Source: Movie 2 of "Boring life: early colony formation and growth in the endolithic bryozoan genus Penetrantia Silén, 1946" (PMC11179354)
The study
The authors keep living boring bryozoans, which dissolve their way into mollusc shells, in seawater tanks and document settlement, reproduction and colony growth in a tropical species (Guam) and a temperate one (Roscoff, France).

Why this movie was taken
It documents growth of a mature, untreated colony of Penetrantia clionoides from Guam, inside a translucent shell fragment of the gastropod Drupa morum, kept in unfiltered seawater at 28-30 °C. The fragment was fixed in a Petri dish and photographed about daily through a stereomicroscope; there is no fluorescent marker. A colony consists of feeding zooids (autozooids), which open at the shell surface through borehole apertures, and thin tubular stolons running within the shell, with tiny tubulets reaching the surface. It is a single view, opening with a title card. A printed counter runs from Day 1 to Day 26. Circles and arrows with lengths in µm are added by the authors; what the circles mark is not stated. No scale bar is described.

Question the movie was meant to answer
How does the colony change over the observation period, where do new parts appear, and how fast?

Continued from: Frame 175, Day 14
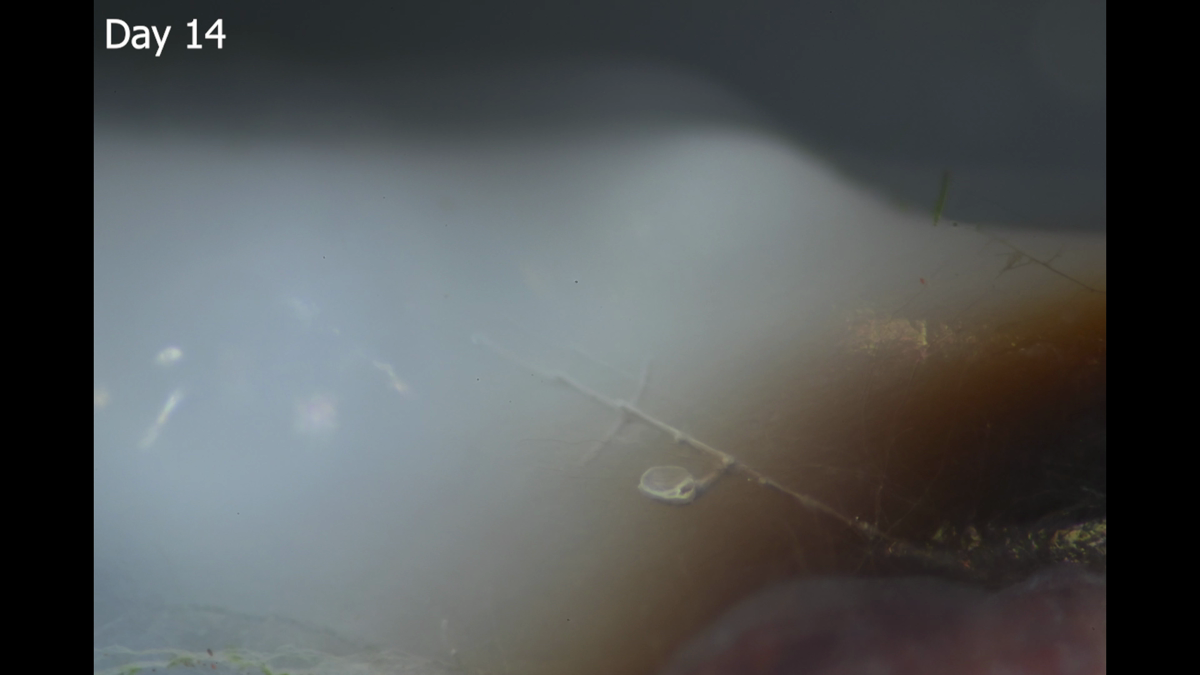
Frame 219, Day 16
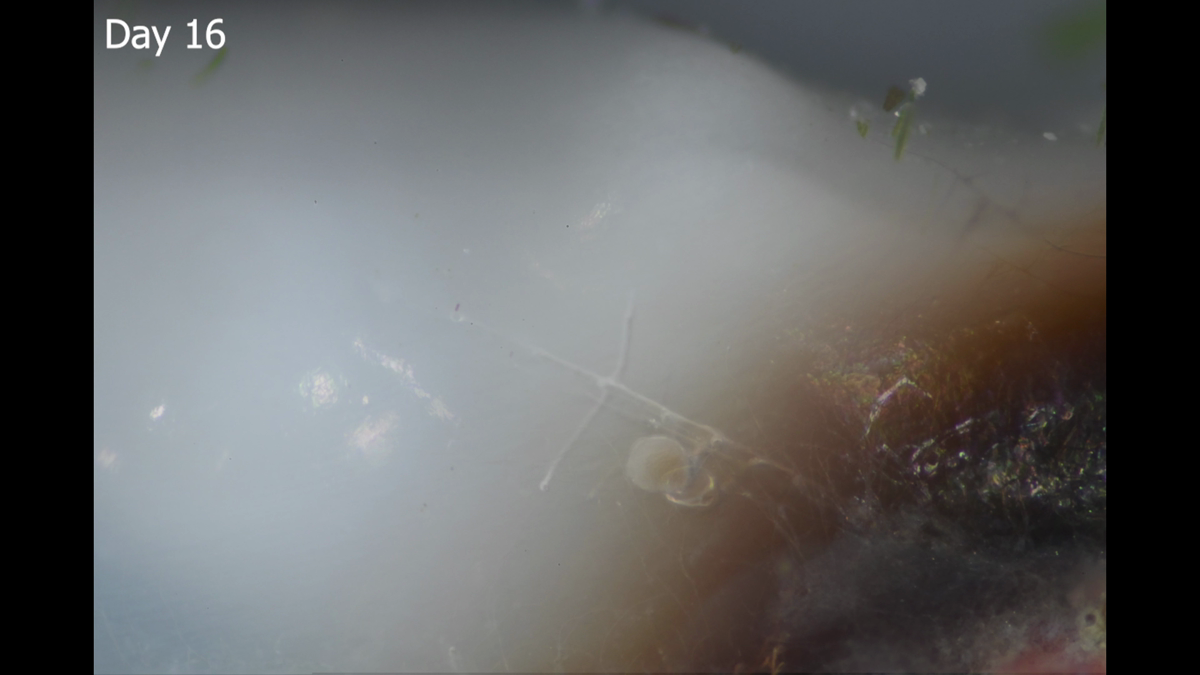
The colony extends along all three axes while its first zooid rounds up. By Day 16 both laterals are nearly twice as long as on Day 14, so they are self-extending stolons, presumably with tips that dissolve shell as the main one does. On Day 15 the authors add 286 µm to the earlier 346 µm, about 41 µm per day if counted from Day 8. Their end point, beside a small dark surface mark, lies no farther past the branching point than the tip already did on Day 13. On Day 16 a faint line runs on to a pale end roughly 150 µm beyond that mark. Either the tip paused and then moved fast, or faint tube was missed on Day 15; from Day 9 to Day 16 the average is nearer 60-70 µm per day.

The first bud is a nearly round ringed chamber on Day 15 and a pale, opaque disc about 110-120 µm wide on Day 16; the ring still seen beside the disc is the previous day's image overlapping. Autozooids of a related species are tubes about 120 µm wide standing upright in the shell (PMC11024686), so this is probably the zooid seen end-on. I see no tentacles, so feeding is still unproven.

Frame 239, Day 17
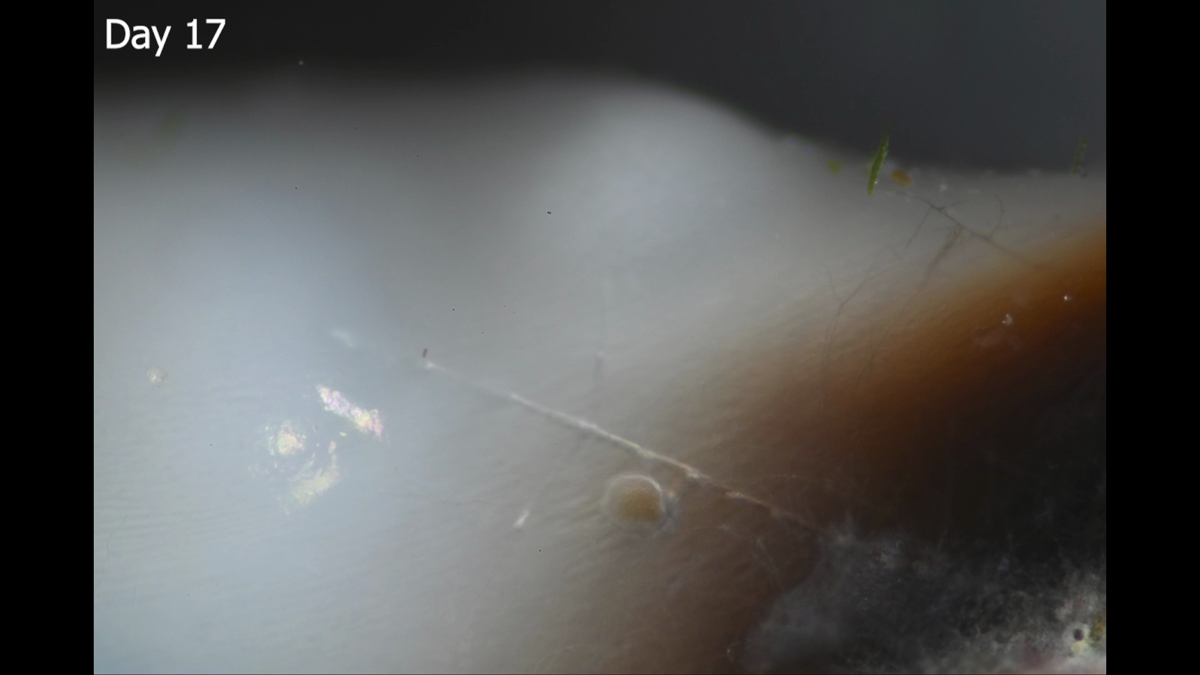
The first zooid probably has its outline set and is now differentiating rather than widening: a single compact round body with a sharp rim and amber centre lies beside the stolon at the bud's site, about as wide as on Day 16. Its unchanged place relative to the stolon makes debris on the shell unlikely. The amber centre may be the retracted feeding body or a forming operculum, but no tentacles show, so feeding remains unproven.

The main stolon still ends in a pale point well beyond the small surface mark, about where it was on Day 16, so it shows no clear one-day advance along this axis. Both laterals persist but are out of focus. The one directed away from the zooid may be longer; tilt and blur prevent a rate.

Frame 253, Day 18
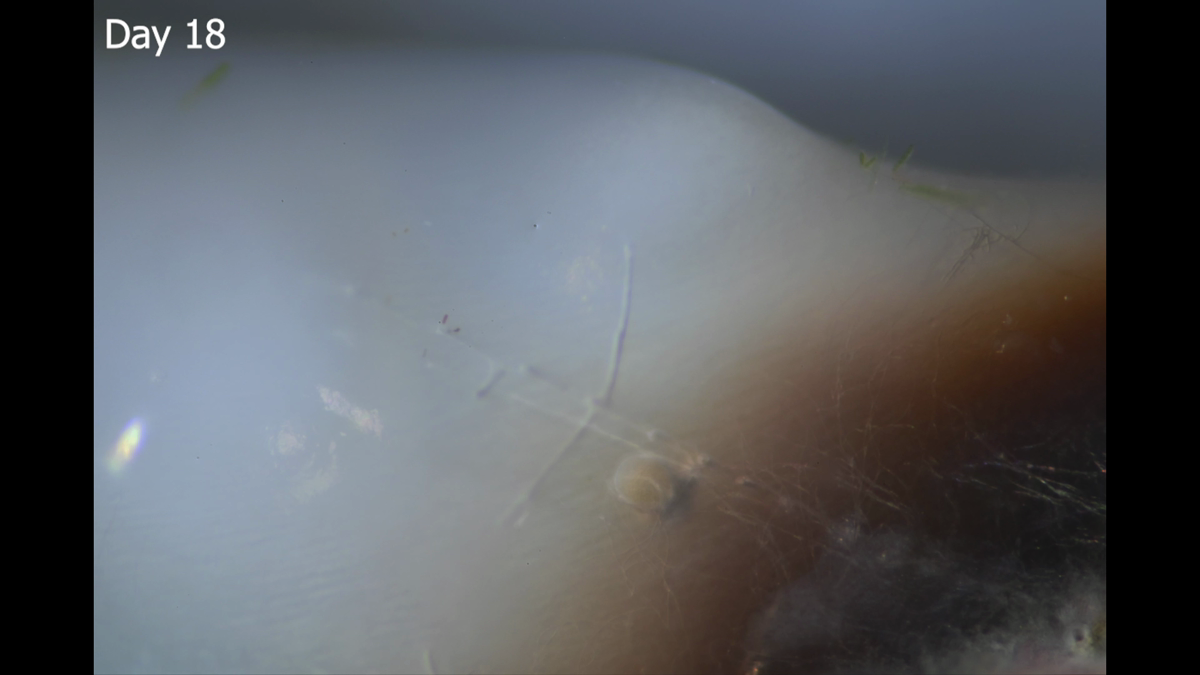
The colony is spreading sideways and appears to be starting another lateral nearer its growing front. The branch directed away from the zooid is now a distinct, gently curved tube about three zooid widths long; the opposite branch reaches a similar distance, and both still meet the main stolon at one point. Clearer focus accounts for some of the apparent gain since Day 17, so I cannot give a daily rate.

A short new prong leaves the main stolon on the zooid's side, between this crossing and the tip. It could become another branch or a zooid bud; either would fit laterals arising in series on young tube. Beyond the surface mark the main stolon continues to a compact node about where its pale end lay on Days 16 and 17, and a faint line runs past it, so this axis is probably extending again.

The zooid keeps its size, with no visible tentacles. The apparent doubling of the main stolon is the previous day's image overlapping, not a second tube.

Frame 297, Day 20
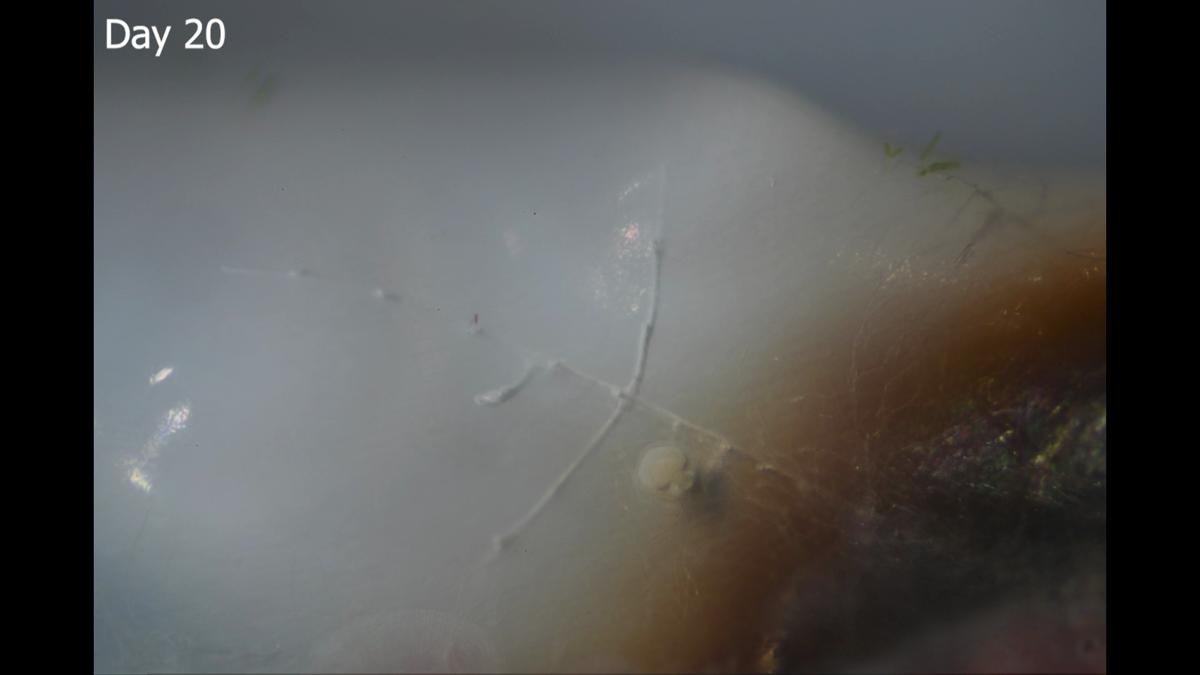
The colony is extending its main axis and laterals while making a second zooid bud. The prong I left unresolved on Day 18, which the authors label "2. bud", has lengthened by Day 19 and by Day 20 ends in an elongated sac on a stalk longer than the first bud's. It repeats the first bud's early change from prong to sac.

The main stolon now carries a row of faint nodes well past the surface mark, with thin tube beyond the last by Day 20. The nodes are spaced about 140 µm apart near the crossing; tubulet pores along stolons of a related species lie 180-200 µm apart, reported as unusually wide (PMC11024686), so tubulets fit them well. The paired branches leave at one node, whereas the second bud's stalk leaves about 40 µm beyond the next, so a bud need not start at a node.

Both side branches have lengthened, the one away from the first zooid gaining a faint extension beyond its previous visible end. The first zooid keeps its place but its round face is now paler and notched on the side toward its stalk. Aperture or operculum development could explain this, as could the altered tilt; no tentacles are visible.

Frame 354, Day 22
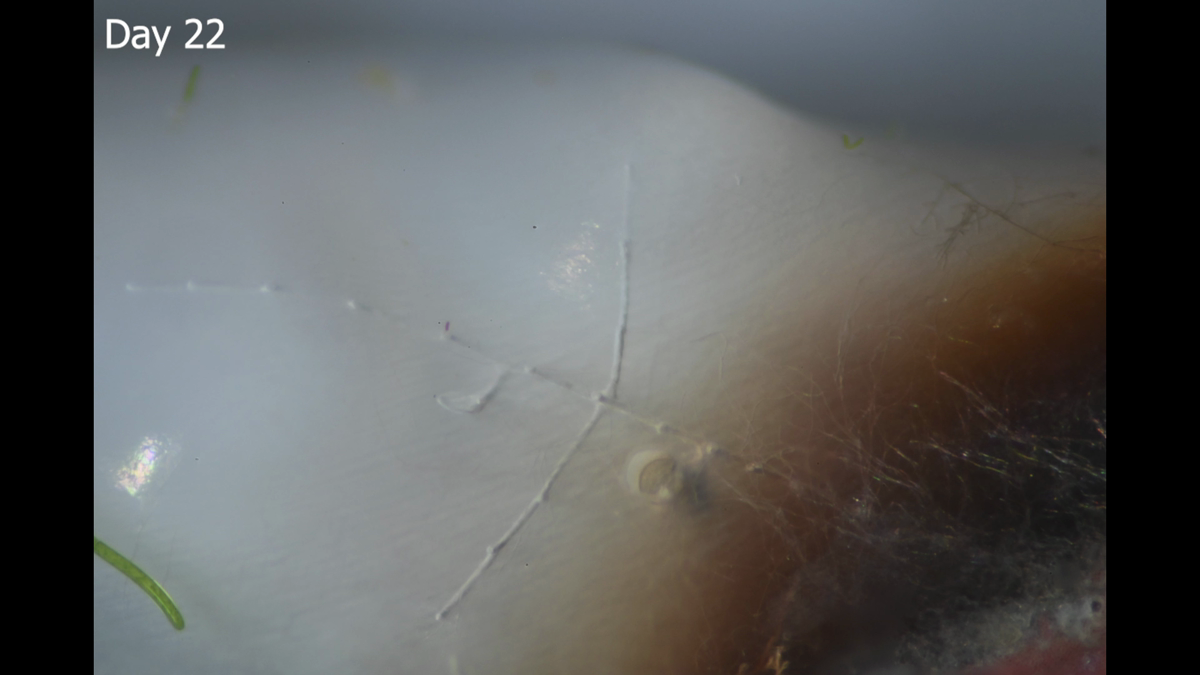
The first zooid is probably opening its aperture. By Day 21 its plain round face has become a pale rim around an amber oval roughly 70-90 µm across, and on Day 22 that oval is darker and sharp-edged. An operculum lying in a borehole aperture would fit, since apertures in this genus are about 80-100 µm wide (PMC11024686), but tilt also changes its appearance and no tentacles are visible.

The main stolon is still extending and leaving nodes behind its tip. Where the tube ended on Day 20 there is now a node, with roughly 100 µm of new tube and a fresh point beyond it. This ties node formation to tip growth, so nodes are probably made in series. On Day 21 the authors add 490 µm, about 80 µm per day if counted from Day 15. Because the tube already ended some 150 µm past their Day 15 point on Day 16, the rate since then is nearer 70 µm per day, little changed.

The lateral on the first zooid's side has gained about 120 µm since Day 20, mostly by Day 21, while the opposite lateral shows no clear gain. The second bud has widened from a slim sac into a clearly outlined loop, probably a chamber being hollowed out as in the first bud.

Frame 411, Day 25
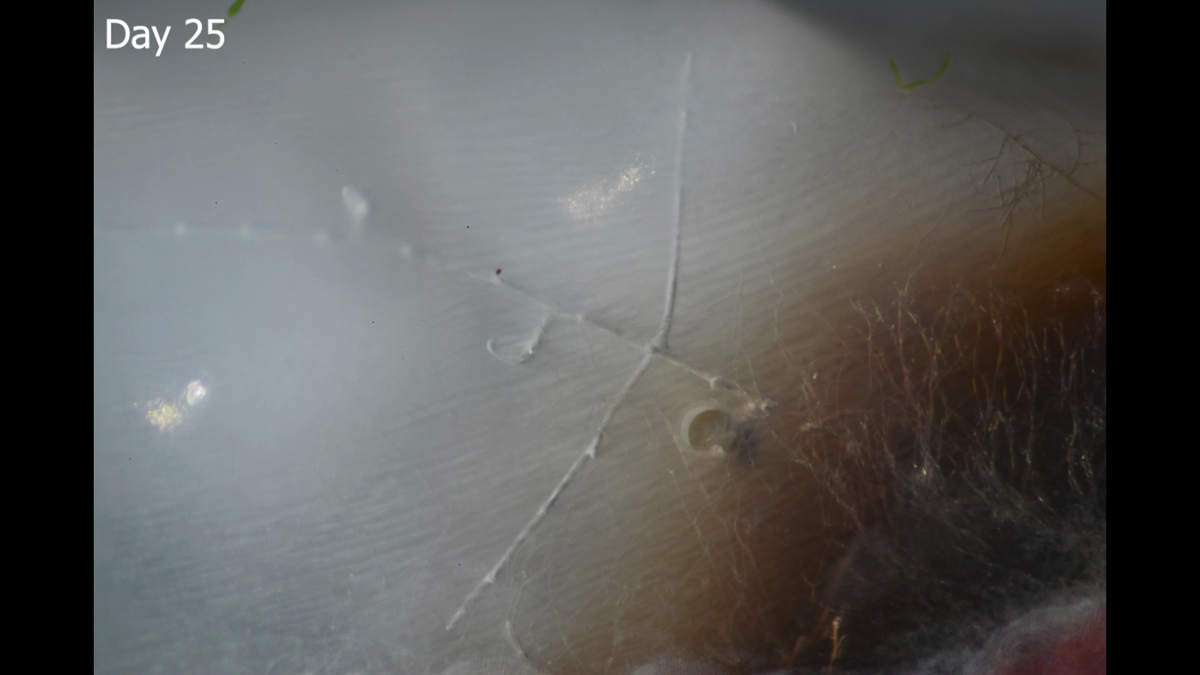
The colony starts a third bud while all three visible stolon axes lengthen. Labelled by the authors on Day 23 and a wider sac by Day 25, this bud lies farther along the main stolon than the second and on its opposite side. In a related species zooids also stand on stalks along both sides of the stolon (PMC11024686). The third bud, like the second, arises between nodes.

The lateral on the first zooid's side now has a node where its Day 22 tip lay, with new tube beyond, supporting serial node formation during tip growth. The opposite lateral gains about 100 µm after standing still from Day 20 to Day 22, and the main stolon reaches the edge of view, so its full advance cannot be measured.

The authors label "Protrusion" at the first zooid on Day 23, about two weeks after its bud appeared. This could mean its feeding body emerging, but I resolve no tentacles. Its oval centre is darker by Day 25, resembling the dark, pale-rimmed aperture of a young founding zooid filmed by the same authors. The second bud's loop has broadened but is not yet round. Branched filaments near the margin also spread, probably algae or fungi.

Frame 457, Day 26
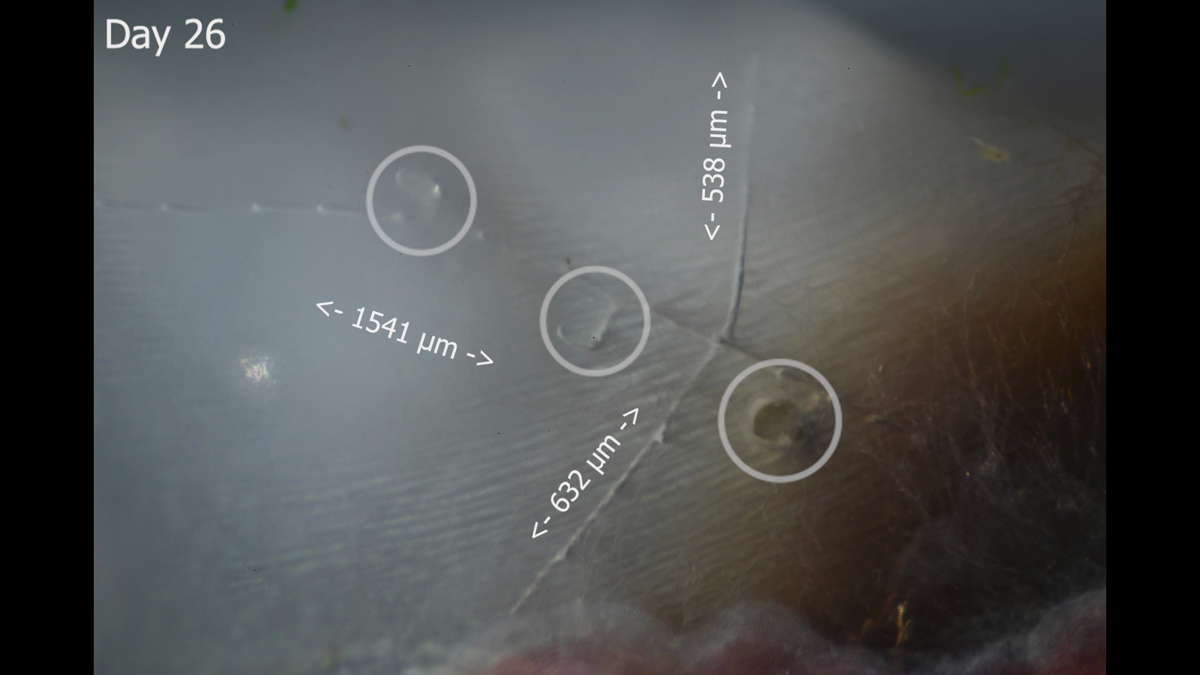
The colony ends as a branching network with one probable zooid and two younger buds, and it shows no clear one-day gain along the laterals. The authors' totals are 1541 µm for the main stolon and 632 and 538 µm for the laterals on the first zooid's side and opposite it. Counted from Day 1, the main axis averages about 62 µm per day; the laterals average roughly 40-50 since appearing around Day 13.

The third bud now shows a curved, loop-like outline resembling the second, consistent with a chamber being hollowed out, though focus and tilt contribute. The second keeps its size since Day 25. The circles enclose these two and the first zooid, which shows a dark oval within its pale rim, probably its aperture, but no tentacles, so feeding is still undemonstrated. Another node lies farther along the main stolon, but the shifted view may simply have exposed it. Overall, stolons extended ahead while zooids developed behind, spreading future feeding sites through the shell.

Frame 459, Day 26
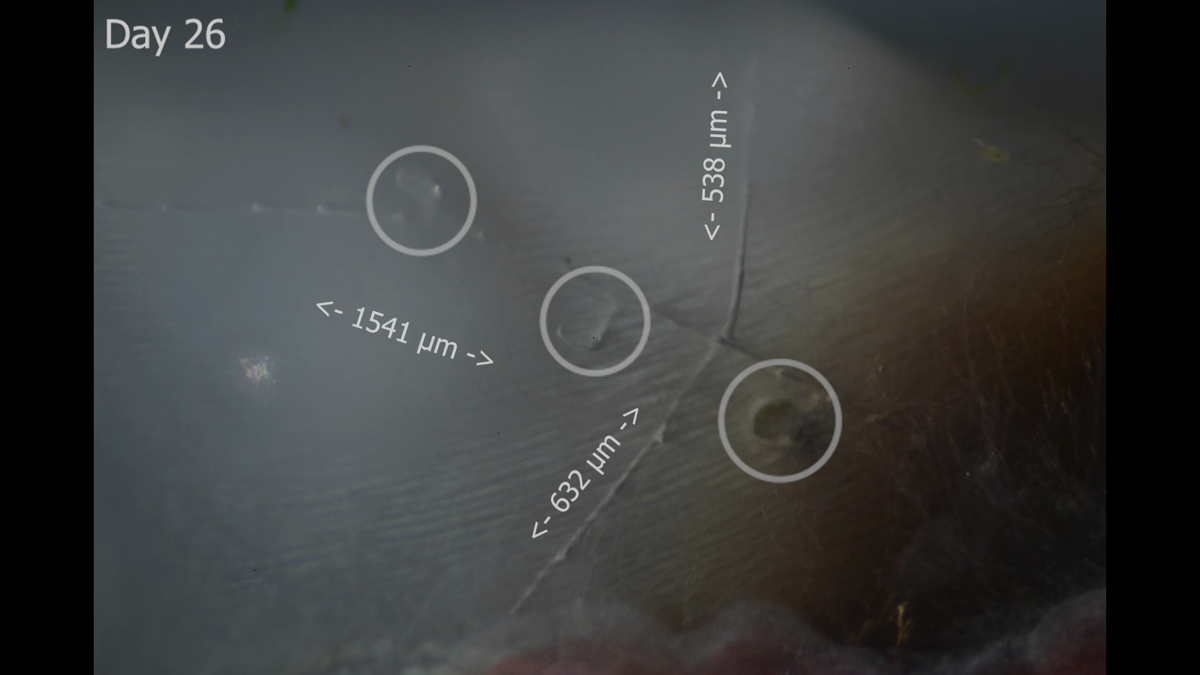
The colony does not change here: the counter stays at Day 26, and the three stolon axes, their nodes and the circled zooid and buds all hold their places while the picture fades out. The fading of the marginal filaments is therefore not dieback.

If the authors' 1541 µm is the sum of new main-stolon growth, the earlier increments leave about 419 µm for Days 21-26, or roughly 84 µm per day. That is somewhat above the 70-80 µm per day before it and about twice the laterals' average, although the stolon leaves the view and its end cannot be checked. Faster main growth need not mean that this tip had first call on shared resources: the tips themselves may differ, and the laterals' averages include their first days as short prongs. Whether the first zooid helped fuel this later growth is also a guess, since its tentacles were never resolved.

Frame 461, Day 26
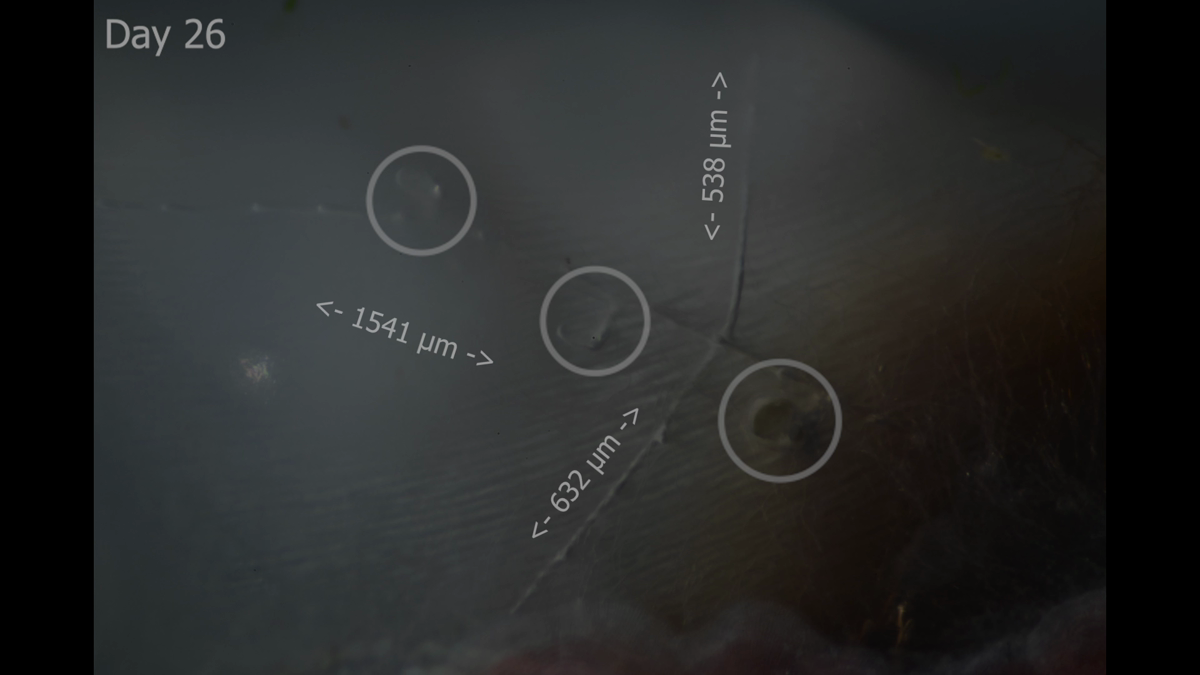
The colony does not change here: the counter stays at Day 26, and the first zooid, both younger buds and all three stolon axes keep their places and outlines as the picture darkens. The dimming of the zooid's centre and the marginal filaments is the fade-out, not retraction or death.

Nothing in this movie tracks food moving through the stolons, so the source of supply stays open. What the record does support is where construction happens: tips lengthen first, and nodes, branches and zooid buds are all seen on tube already laid down. It does not show that a node must come before a bud, since the second and third buds arose between nodes.

